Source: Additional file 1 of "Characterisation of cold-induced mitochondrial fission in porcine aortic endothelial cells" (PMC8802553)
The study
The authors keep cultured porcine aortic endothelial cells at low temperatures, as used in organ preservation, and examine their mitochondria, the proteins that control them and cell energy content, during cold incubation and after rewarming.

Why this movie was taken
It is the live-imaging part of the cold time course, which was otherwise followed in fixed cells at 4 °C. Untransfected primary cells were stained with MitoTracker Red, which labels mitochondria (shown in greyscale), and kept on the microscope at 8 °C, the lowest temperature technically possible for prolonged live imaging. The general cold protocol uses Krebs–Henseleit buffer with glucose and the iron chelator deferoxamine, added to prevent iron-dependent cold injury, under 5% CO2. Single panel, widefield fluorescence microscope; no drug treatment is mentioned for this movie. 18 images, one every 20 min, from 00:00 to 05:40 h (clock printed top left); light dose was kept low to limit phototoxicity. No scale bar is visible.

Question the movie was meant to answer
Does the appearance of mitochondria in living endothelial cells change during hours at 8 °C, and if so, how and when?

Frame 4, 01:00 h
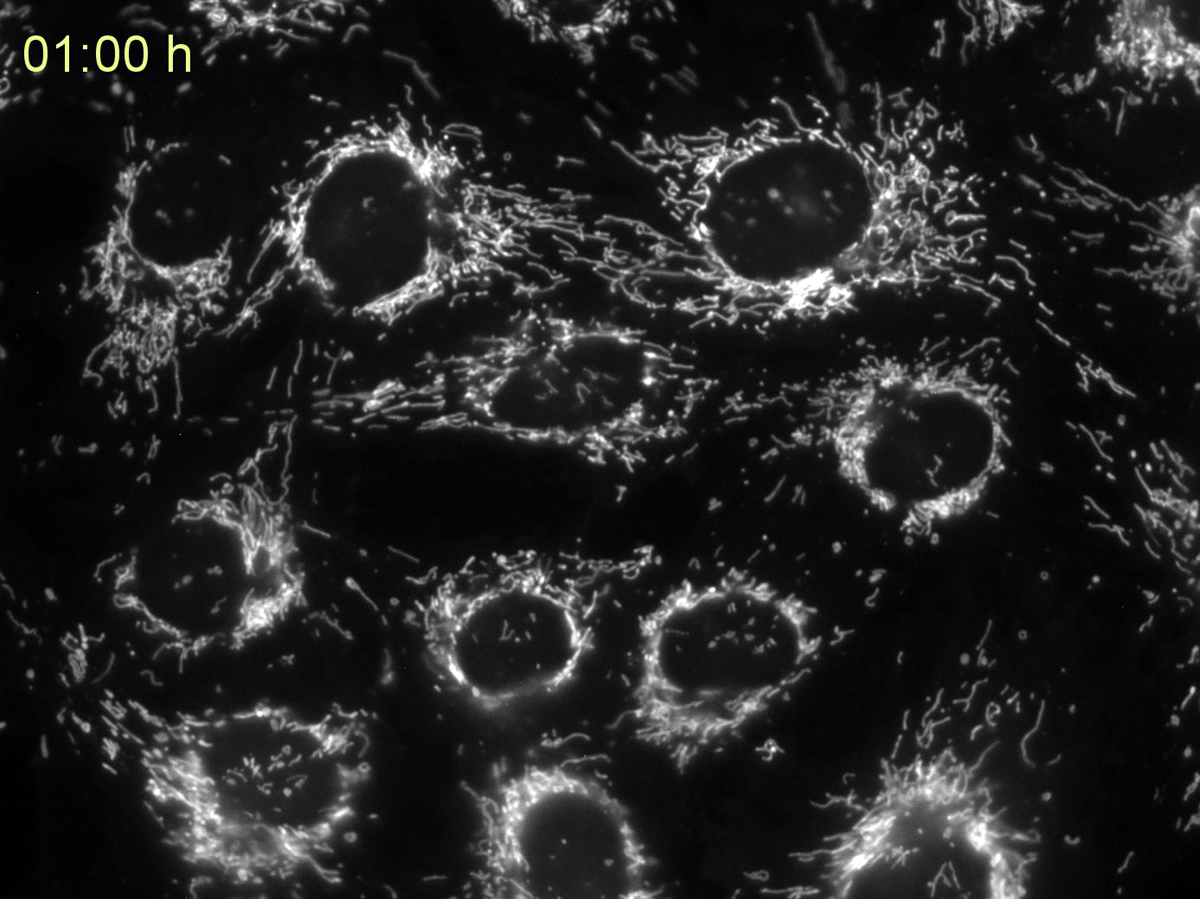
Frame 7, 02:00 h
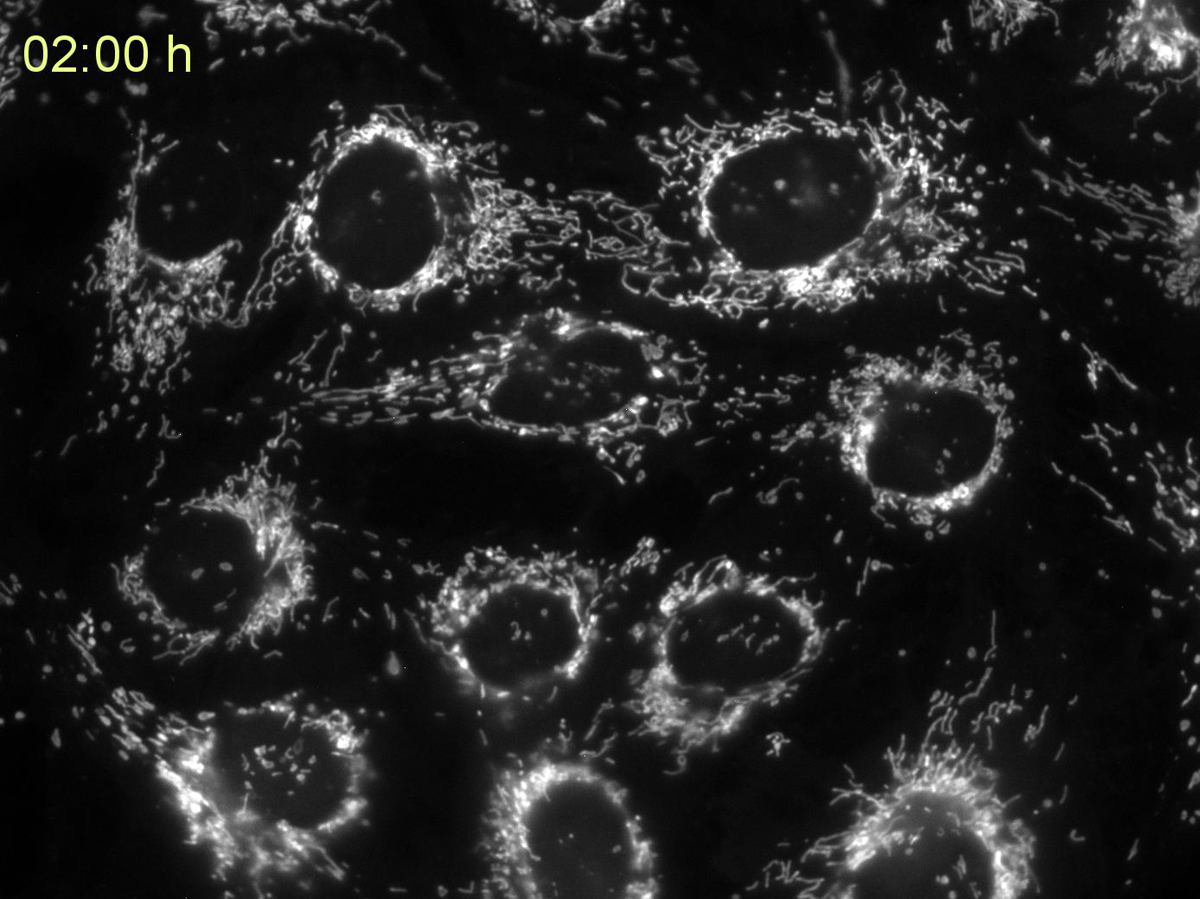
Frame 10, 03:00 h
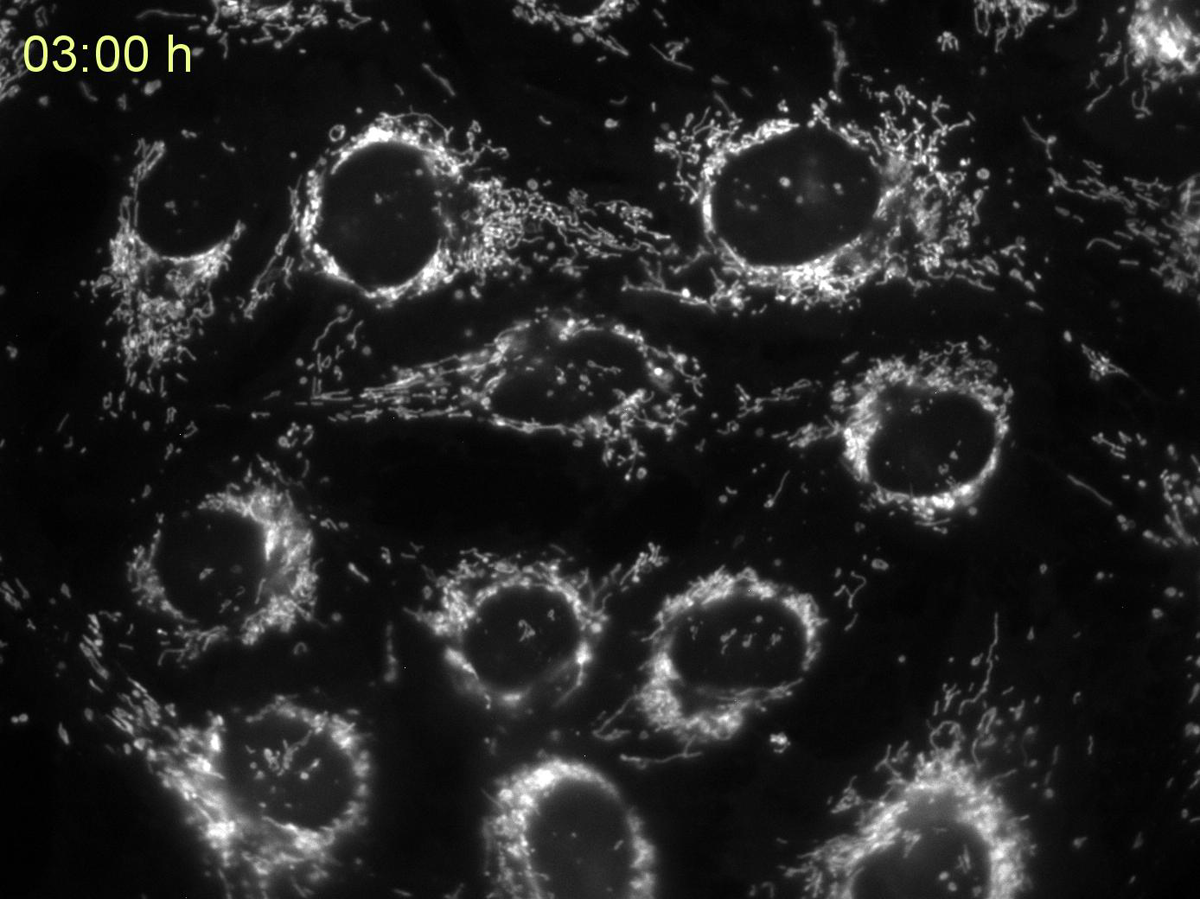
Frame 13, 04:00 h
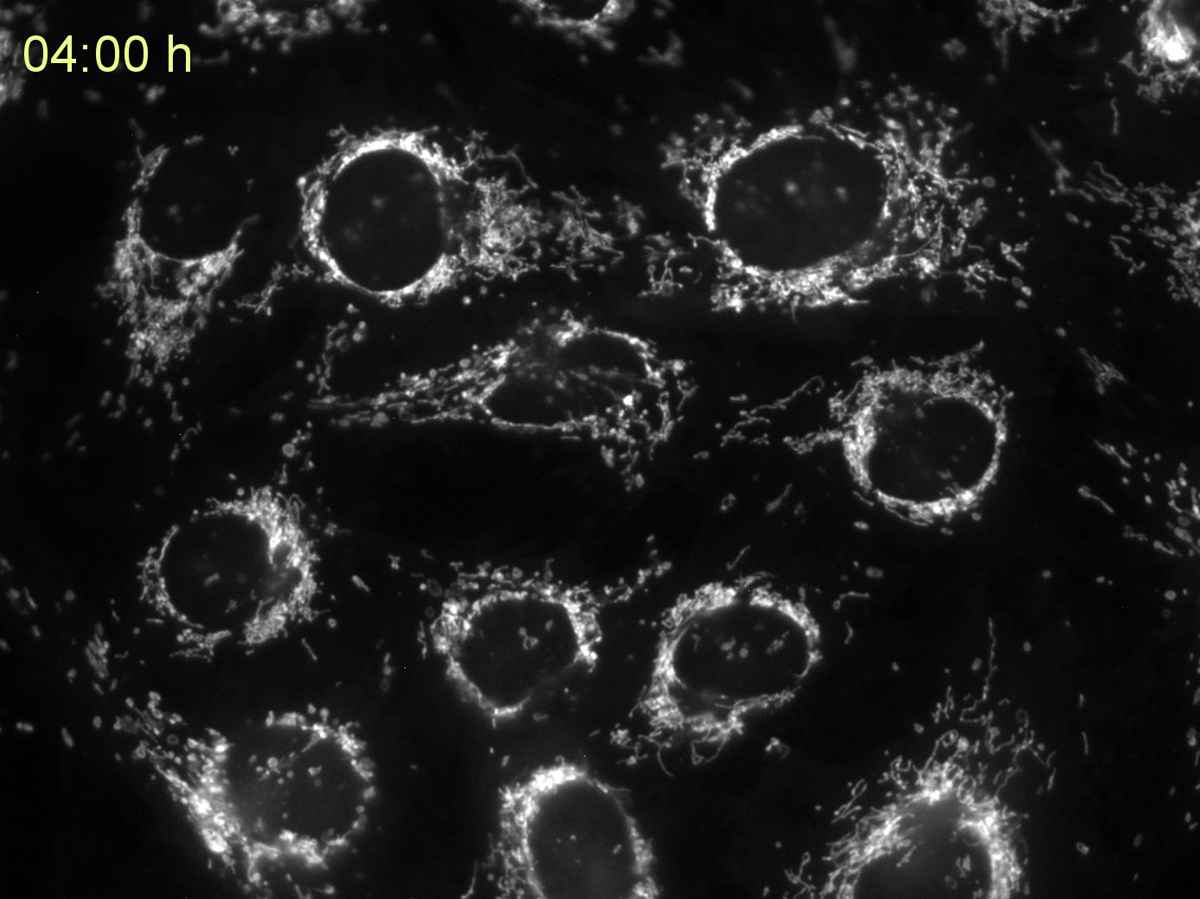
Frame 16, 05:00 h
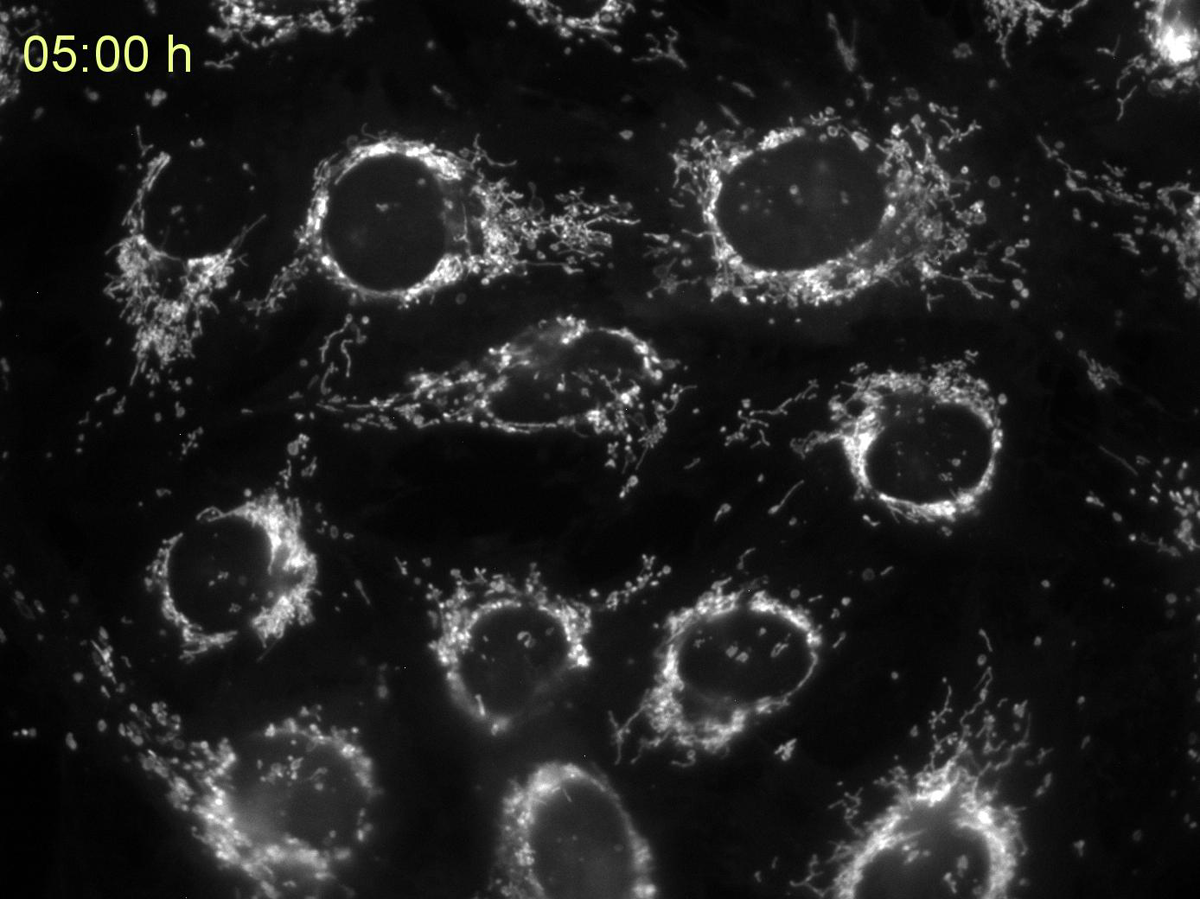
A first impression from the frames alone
Mitochondria straighten and bundle just before they bead and break. Seen: at 02:00 the process holds loosely staggered rods. By 02:40-03:00 they lie as thin, tightly bundled threads converging on a narrow tip. Beads appear at 03:20, round bodies at 03:40, and mostly short pieces and hollow spheres by 04:00, still in line. The threads between the two large cells also straighten (02:20) before curling (03:00). Established: membrane tubes under tension or osmotic load can pearl into beads without a dedicated scission machine. Inference: a transient rise in tension, perhaps from narrowing of the cell process or uneven cytoskeletal contraction, may prime tubules to pearl, with division secondary. This differs from simple loss of tension or slow fusion. Narrowing would also be a mild change in cell shape that mitochondrial images alone could miss.

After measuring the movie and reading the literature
Cold mitochondria: no clear tightening before they fragment
In the one tapering cell said to show it, mitochondria do not measurably straighten or pack together before they break up in the cold; they were best aligned when filming began, and their thin look at three hours is partly just a sharper image.

The claim was that mitochondria in a tapering cell process straighten and bundle at about 02:40-03:00, then bead and break, as if tension primed them to pearl. It rests on one process and one patch between two cells. Tension, cell outline and cytoskeleton were not imaged, so the mechanism is untested and cannot be tested here.

What is seen: a bright clump and rods give way to thin parallel threads at frames 9-10, and later to shorter pieces and round or ring forms still in line.

The distinct tightening is not supported. Alignment in the process is highest at the start and lower later: with focus matched and brightness removed, 0.53 in frames 1-2, 0.39 in frames 6-8, 0.40 in frames 9-10 and 0.31 at the end. In the between-cell patch it is 0.33 in frames 3-5 and 0.18 in frames 9-10. Neither of the two places rises above its early level. Threads are 14-14.5 px apart at frames 9-10 and 13 px apart at the start, so they are not more tightly packed. Segments are no straighter than at frame 1. The process does not narrow suddenly; one of four bands narrows slowly over hours.

The thin look is partly optical: thread width is smallest at frame 10 across the whole field and swells everywhere in blurred frames. A ring and a sphere are in the process at frames 3 and 5, before the supposed tightening.

Some measurements point the other way. Order rises by 0.09 from frame 8 to 9 even after blurring, and the distal half shows a small bump (0.45, 0.52, 0.42), inside its error and below its value at the start. The process thins more than the field (22% against 13%). Across 33 field tiles order peaks at frames 3-5 in 17 but late in 12, so falling alignment should not be extended to the whole field. The clump did rearrange, once, in one cell.

The simplest account is the cold fragmentation the paper already reports, with ring and blob forms (Figs 1, 2, 4, 5), seen through changing focus. Loss of microtubules could explain fading alignment: they are absent at 48 h in the cold and return on rewarming (Fig. 10), and other work ties mitochondrial orientation to them (PMC10008531). That is inference at 2-4 h and 8 °C. The rewarming movie shows the reverse trend, with improving focus. I rate the finding low.

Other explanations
1. Transient tension or narrowing primes pearling, about 6%. For: distal order bump at frames 9-10; in-line round bodies later; slow narrowing of the process base. Against: not above early alignment, spacing not tighter than at the start, no sudden narrowing, ring and sphere earlier. Regular bead spacing and continuity of a thread cannot be tested at 20 min.
2. Focus alone, about 5%. For: field-wide width dip at frame 10. Against: the frame 8-9 rearrangement survives blur matching.
3. Light-induced pearling with a red dye, about 4%. For: described for MitoTracker Red CMXRos in fibroblasts (PMC11853634). Against: fixed, unfilmed cells fragment by 3 h at 4 °C (Figs 2, 5, 8). No unfilmed control at 8 °C.
4. Slow retraction of the process without a bundling event, about 5%. For: base width 65 to 48 px. Against: seen in 1 of the 4 bands; no membrane marker.

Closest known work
Nearest: PMC8802553 (source, opened): same cells and movie; reports fragmentation and ring, blob and lasso forms. Different: no alignment or straightening. What is left as new: nothing established.
PMC11235264 (opened by keyword): same model, rewarming; notes mammalian microtubules disintegrate in the cold; no alignment time course.
PMC6076979 (opened by keyword): human endothelial cells lose microtubules and stress fibres in cold preservation, diffuse by 6 h; not mitochondria.
PMC10008531 (opened by keyword): mitochondrial orientation follows microtubules and is lost with nocodazole in frog melanocytes; different cell, drug, temperature.
PMC13627768 (opened by keyword): review of tension-driven mitochondrial pearling; requires periodic spacing, continuity and time resolution, none available here.
PMC11853634 (opened by keyword): pearl-necklace mitochondria caused by light with red dyes; no cold.

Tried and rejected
Searching sub-boxes and blur levels for an order peak at frames 9-10: none exceeds 1.5 SD from a straight-line trend, but a line is a poor baseline where frames 5-8 dip, so a focus-matched test with bootstrap was added. Skeleton intensity variation as a bead index: no clear onset and focus-dependent. Round-body template counter: field 69 (frame 3), 101 (6), 98 (9), 102 (12), process 2-5 through frame 13; it also marks nuclear spots and misses forms, so it cannot time beading. Whole-field coherence: rises when defocused, so not evidence for late alignment. Distal width band x=300: contaminated by neighbours.

